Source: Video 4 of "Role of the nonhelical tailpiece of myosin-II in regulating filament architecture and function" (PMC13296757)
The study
Nonmuscle myosin-II heavy chains end in a short nonhelical tailpiece (NHT). The authors alter or remove it and examine myosin filaments in vitro and in cultured human osteosarcoma-derived U2OS cells.

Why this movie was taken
It is one of a set filming GFP-tagged myosin-IIA, full-length or altered, during treatment with Y-27632, an inhibitor of ROCK, a kinase that promotes phosphorylation of the myosin regulatory light chain. Here wild-type U2OS cells express GFP-NM-IIAΔNHT (myosin-IIA heavy chain lacking the NHT; green, the only channel). Endogenous myosin-IIA and -IIB were knocked down by siRNA 72 h earlier, to varying degrees. The first frame is before the drug; 10 µM Y-27632 was added right after it and is present in all later frames. The paper calls linear arrays of GFP-myosin stress fiber-like structures. Single panel, live spinning-disk confocal imaging, 5 min between frames, printed clock (hh:mm) from 00:00 to 01:35. Scale bar 10 µm.

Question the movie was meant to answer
What happens to the distribution and organisation of myosin-IIA lacking its NHT, over time, after ROCK is inhibited?

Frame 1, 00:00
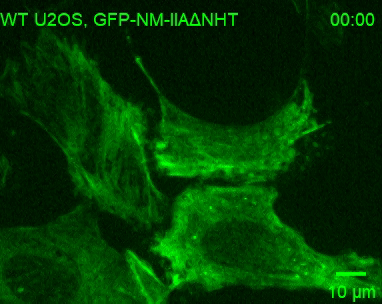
Nonmuscle myosin-IIA assembles tail to tail into bipolar filaments of roughly 30 molecules, whose motor heads pull on actin to tension stress fibers and the cell cortex. ROCK sustains this by promoting regulatory light chain phosphorylation, partly through inhibition of myosin phosphatase; phosphorylation activates the heads and favors the extended, assembly-competent molecule over the folded one. In other work, the NHT limits filament assembly and carries a phosphorylation site linked to disassembly. The experiment asks whether myosin lacking it stays in its arrays once ROCK is blocked, or redistributes. Endogenous myosin-II remaining after the incomplete knockdown may co-assemble with it.

Before the drug, the tailless construct still associates with contractile structures. The upper-left cell holds many roughly parallel stress fiber-like structures, and its upper-right neighbor concentrates myosin in bundles along its lower side. That neighbor's smooth concave free edge, strung between two pointed corners, suggests tension between adhesions. Organization varies: the lower-right cell has myosin enriched at its periphery, a few bright puncta and a dim nuclear region, while the lower-left cell is mostly diffuse apart from bright edge bundles nearby. Diffuse signal could be unassembled myosin or filaments too small or scattered to resolve here. Differences in expression or knockdown probably contribute, so each cell is best compared with itself.

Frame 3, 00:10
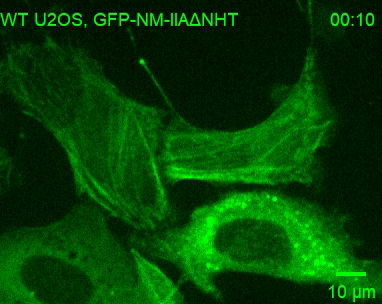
Within 5 minutes of ROCK inhibition, myosin-IIA lacking its NHT starts leaving contractile arrays, but unevenly between cells. The lower-right cell responds most: its peripheral enrichment gives way to diffuse cytoplasmic signal by 00:05, and by 00:10 its bottom-edge fibers have faded and bright puncta have multiplied around the nucleus. Its concave right flank has also pushed outward as a dim, ragged margin, as expected if cortical tension falls. The bright edge bundles next to the lower-left cell also dim by 00:10.

Probably myosin phosphatase, freed from ROCK, dephosphorylates the light chains, so filaments lose their grip on actin or disassemble. The puncta could be clustered filaments or aggregates. Both lower nuclei are now sharper, so a focal shift may exaggerate the diffuse look.

The upper cells keep their long arrays. The upper-left one has fewer, thinner fibers over a hazier background. Its neighbor even becomes more ordered: the patchy myosin along its lower side lines up into straight, continuous bundles as the cell spreads outward at its right side. Other light chain kinases, such as MLCK, may sustain these.

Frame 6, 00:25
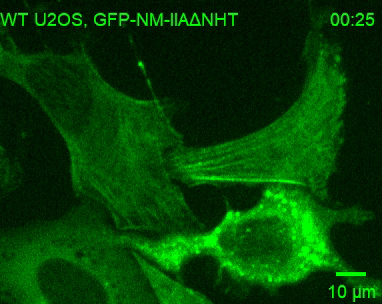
Myosin-IIA lacking its NHT now leaves the arrays in the upper-left cell too: its long fibers and bright right-edge bundle fade between 00:10 and 00:20, leaving haze and a few faint threads as the cell spreads at its lower right. So its arrays respond later than the lower-right cell's, and they are thinned rather than erased. Focus may contribute, but the neighbor's sharp cable argues against it as the sole cause.

That neighbor loses its oblique fibers, while its lower bundles gather into one edge cable, brightest around 00:20, plus fine fibers converging on its narrowing left end. Its ragged right margin advances. In other cultured fibroblasts, peripheral fibers are less affected by Y-27632 than central ones, with MLCK sustaining the periphery [PMC7415145], which may explain this survivor.

In the lower-right cell, the edges cave in above and below, leaving a narrow neck beside the nucleus and trailing arms, while puncta gather into brighter perinuclear clumps. Weakened cortical support between persistent adhesions probably allows this, though residual contraction is possible. Its brightness may partly reflect a thicker cell body, so the clumps needn't mean more assembly.

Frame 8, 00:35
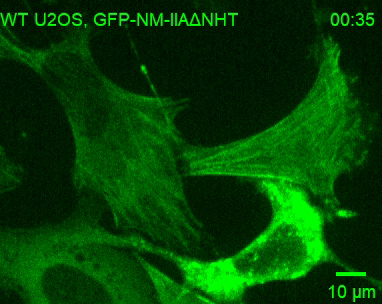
The lower-right cell draws itself into a compact body, so its tailless myosin-IIA piles up around the nucleus instead of spreading through flat cytoplasm. By 00:30 its separate bays have merged into one smooth concave edge, and by 00:35 its puncta blend into bright masses flanking a smaller nuclear profile. The left arm thins to a strand, while the right arm leaves a bright tip barely connected to the body. Such a taut arc suggests residual tension between adhesions, so weakened cortical support alone, as I proposed earlier, is probably insufficient. Thickening and signal saturation prevent reading the brightness as assembly.

In the upper-right cell, the edge cable dims toward the level of its finer neighbors, so this survivor is weakening too. Fine fibers persist as the ragged right margin advances, probably because lower tension favors protrusion. The upper-left cell narrows at its upper end yet shows clearer threads toward its lower tip; its arrays were not fully lost, though focus or partial reassembly could explain their return.

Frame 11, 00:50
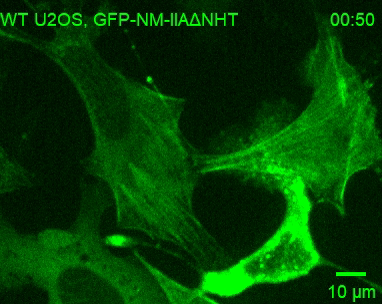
Loss of myosin-IIA lacking its NHT from the arrays is neither complete nor one-way. In the upper-left cell, central and lower bundles become thicker and clearer by 00:40, are sharpest at 00:45 and remain at 00:50 as its left edge withdraws. Focus may help, but bundling or reassembly of remaining filaments is plausible.

The upper-right cell remodels its contractile system. Its lower cable loses its right portion, while bundles strengthen near its upper tip and along its right flank, where smoother arcs replace ragged margin. Dim veils extend beyond its concave edge from 00:40, opposite the place where the lower-right cell meets it. These myosin-poor lamellipodia could be its own, released by lower edge tension, or the lower-right cell's front passing across it.

Between 00:40 and 00:45 the lower-right cell's strand toward the lower-left cell collapses to thin, beaded threads; its far end gathers into a bright lump, compact by 00:50, suggesting stored tension and possibly membrane retraction. The body narrows, yet its upper end sends granular, myosin-bearing cytoplasm along its neighbor's edge, so retraction now accompanies local protrusion.

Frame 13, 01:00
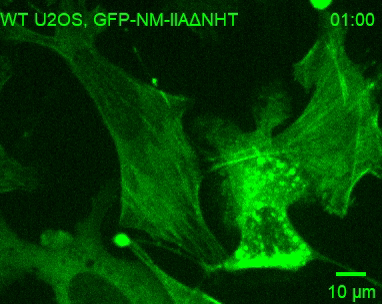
The lower-right cell switches from compact retraction to directed spreading, showing that ROCK inhibition hasn't stopped it from moving. By 00:55 its upper end fans across the neighbor's bundles beyond a narrow waist; by 01:00 the waist widens, the dim nuclear region shifts the same way, and the bulky left end shrinks to a short tail. Tailless myosin-IIA remains concentrated in a bright band at the opposite, rear edge, where residual contractility could help push the body forward, although thickness may explain the brightness. Discrete puncta enter the thinner front, so the earlier clumps were at least partly crowded puncta.

Beyond the neighbor's arm this front joins the two dim veils, one now on a narrow stalk and set off from the upper-right cell's edge by a notch, so they are probably its leading lamellipodia. The upper-right cell is losing that arm: its tip ends just short of the upper-left cell, and only a short cable segment still crosses the front. Its flank bundles stay, while its pointed lower corner broadens into a ragged lobe.

The upper-left cell's left edge withdraws further and straightens beside persistent lengthwise fibers, consistent with some remaining tension.

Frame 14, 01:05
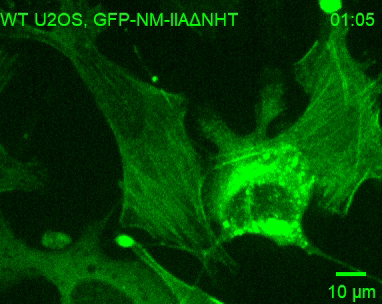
The lower-right cell now pulls its rear in, completing a step begun by the spreading front. Its rear edge advances roughly 8-12 µm in 5 minutes while its upper boundary moves much less, so the body shortens and widens around a rounder dim nuclear region. This fits the earlier idea of residual rear contractility, although elastic recoil after adhesion release could do the same. Tailless myosin-IIA shrinks from a continuous rear band to a shorter, lens-shaped mass, and a second bright mass appears ahead of the nucleus. Rear enrichment is therefore no longer exclusive, and the cell's thickening again prevents reading brightness as assembly. A bright seam across the nuclear region may be cytoplasm in a nuclear fold. Thin tethers persist at both rear corners, probably at lingering adhesions.

The front's two lobes narrow, one extending farther outward, and the upper-right cell's cable segment still lies across the front behind them. The upper-right cell keeps fine parallel fibers, though its bright upper bundle dims; the upper-left cell's arrays hardly change, suggesting a lasting, partly ROCK-independent pool.

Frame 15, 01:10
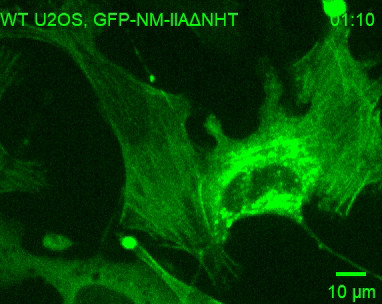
The lower-right cell keeps drawing its rear forward while its front barely gains ground. Its rear edge moves another 5-10 µm and smooths from a lumpy margin into a concave arc between two corners. The right corner still trails a beaded tether, and the left has granular cytoplasm reaching along its neighbor, so adhesions probably anchor both and the edge between them carries tension. The nucleus flattens into a bean shape along the rear myosin mass, as if compressed between it and the front.

Both masses of tailless myosin-IIA are less saturated, exposing streaks. Those ahead of the nucleus run at the place and angle of the upper-right cell's cable segment, so they are probably the last of that neighbor's arm rather than new bundles. Those in the rear mass follow the rear edge and could be the cell's own aligned myosin, unmasked by thinning or newly gathered under tension.

The front's left lobe collapses to a knobbed stalk and the other narrows, while cytoplasm fills in beside the upper-right cell, so protrusion is unstable. That cell's free upper-left edge bundle fades; the upper-left cell's arrays persist.

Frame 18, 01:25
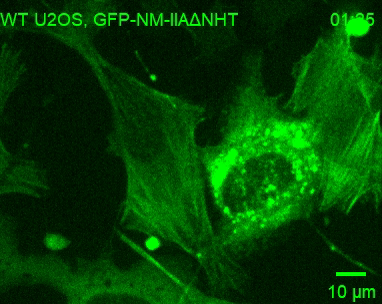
The lower-right cell stops pulling in its rear and spreads there again, so its polarity was transient. The concave rear arc holds at 01:15, fills from its left side by 01:20, and by 01:25 bulges outward as a thin, dim margin, while the right tether fades near the body. The nucleus rounds from a bean to an oval, as expected if compression eases. The front's knobbed stalk is gone by 01:15, and a broader sheet then advances beside it.

As the cell flattens, its tailless myosin-IIA masses break up into puncta, leaving a bright crescent beside the nucleus. The rear streaks did not last, so any aligned bundles there were short-lived. The puncta could be aggregates or clustered filaments freed from tension-bearing arrays.

By contrast, the upper-right cell's parallel fibers brighten and its upper-left edge bundle returns, so that fading was reversible. Partial rebuilding, bundling or focus could explain this. The upper-left cell's lower arrays persist. At the far left, two lobes reaching in from cells outside the field sharpen into crisp parallel bundles that run to their edges, so organized arrays can form or extend into spread regions with ROCK still inhibited.

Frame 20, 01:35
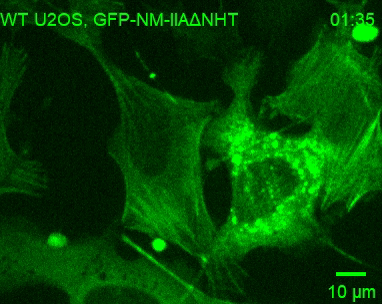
Even after 95 minutes of ROCK inhibition, the cells keep reshaping. The lower-right cell releases its flank facing the upper-left cell, mostly after 01:30: that edge retreats about 7 µm to a nearly straight line beside the nucleus, while its former rear margin keeps spreading outward by several micrometres. Its myosin crescent loses its compact form as puncta spread toward the front. The front narrows to a neck with a flared tip, and gaps open beside both neighbors, so local adhesion loss with residual tension or elastic recoil is likely.

The upper-left cell now has a clear concave bundle facing the gap, and its lower fibers persist over haze. The upper-right cell advances a ragged lobe about 8 µm as its upper-left edge bundle fades again, while a cable on its far side stays bright.

Myosin-IIA lacking its NHT thus ends divided between perinuclear puncta, diffuse signal and surviving arrays. ROCK inhibition remodels the arrays without abolishing them. In the companion movie of full-length myosin-IIA most arrays dissolve by 00:10, so their survival here fits a role for the NHT in disassembly, though expression and knockdown may differ.

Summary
Nonmuscle myosin-IIA filaments pull on actin to tension stress fibers and the cortex; ROCK supports this by promoting light chain phosphorylation. Before the drug, tailless myosin-IIA already occupied stress fiber-like arrays and cell edges. It does so too in the companion movie of cells without endogenous myosin-IIA, so neither the NHT nor co-assembly with that isoform is required; residual myosin-IIB could still help.

After ROCK inhibition, the lower-right cell lost its peripheral enrichment by 00:05 and accumulated perinuclear puncta by 00:10. The upper-left cell's arrays faded by 00:20-00:25, while its right-hand neighbor gathered patchy edge myosin into a cable, which weakened from about 00:25. The upper-left cell's bundles reappeared by 00:40, were sharpest at 00:45, then partly blurred; both upper cells kept arrays to 01:35, and border lobes gained crisp bundles after about 01:05. Other light chain kinases, incomplete inhibition or slower disassembly of tailless filaments could explain this.

Cell shape changed alongside. The lower-right cell compacted by 00:35, spread past its neighbor by 01:00, drew in its rear by 01:10, then flattened again by 01:25. Its neighbor lost its arm toward the upper-left cell. Weakened contractility probably permitted protrusion, while residual tension or elastic recoil drove retraction.

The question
After ROCK inhibition, myosin-IIA lacking its NHT shifts partly from arrays toward diffuse signal and, in one cell, perinuclear puncta, but many arrays survive or return. Compare the upper-left cell at 00:00 (many fibers), 00:25 (haze with faint threads) and 00:45 (renewed bundles), and the lower-right cell at 00:00 and 00:25 (periphery to puncta). In the upper-left cell, line-like signal falls by roughly a third to a half by 00:20, recovers most of the loss by 00:45 and drifts back near its low.

In the companion movie of full-length myosin-IIA in the same cell type and drug, most arrays dissolve into diffuse signal by 00:10, leaving few fibers for most of the recording. The two NM-IIA-knockout companions show the same contrast. Reduced disassembly without the NHT is therefore the likeliest reading.

Diffuse signal cannot be equated with disassembled myosin, and shape, focus and saturation confound brightness. Few cells, variable knockdown and expression, and no vehicle-treated movie limit how much can be attributed to tail loss.

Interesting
1. Arrays return in the drug (from 00:40). Tailless filaments may survive dephosphorylation and re-bundle, or other kinases, such as MLCK, may rebuild arrays. Crisp bundles in lobes newly spread into the field favor formation or extension over focus alone. Recovery is moderately certain; its mechanism is not. Test by adding an MLCK inhibitor or refreshing Y-27632, while tracking light chain phosphorylation and photobleaching recovery.

2. Rear myosin and nuclear shape change together. A rear band at 01:00 precedes rear advance and a bean-shaped nucleus at 01:10; the nucleus is rounder by 01:35. Residual contraction may push the nucleus, but recoil or flattening could explain this. Confidence is low to moderate. Test with a nuclear marker, traction microscopy and local laser ablation.

3. Puncta persist through repeated spreading. Here they dominate only one of the clearly followed cells, but some cells in the companion tailless movie carry them too, and the full-length movies show few. They might be over-stable filament clusters, aggregates or myosin near vesicles, perhaps related to expression level. Their persistence is fairly certain; their identity is not. Test with super-resolution or correlative electron microscopy, organelle markers, photobleaching and expression-matched full-length myosin.

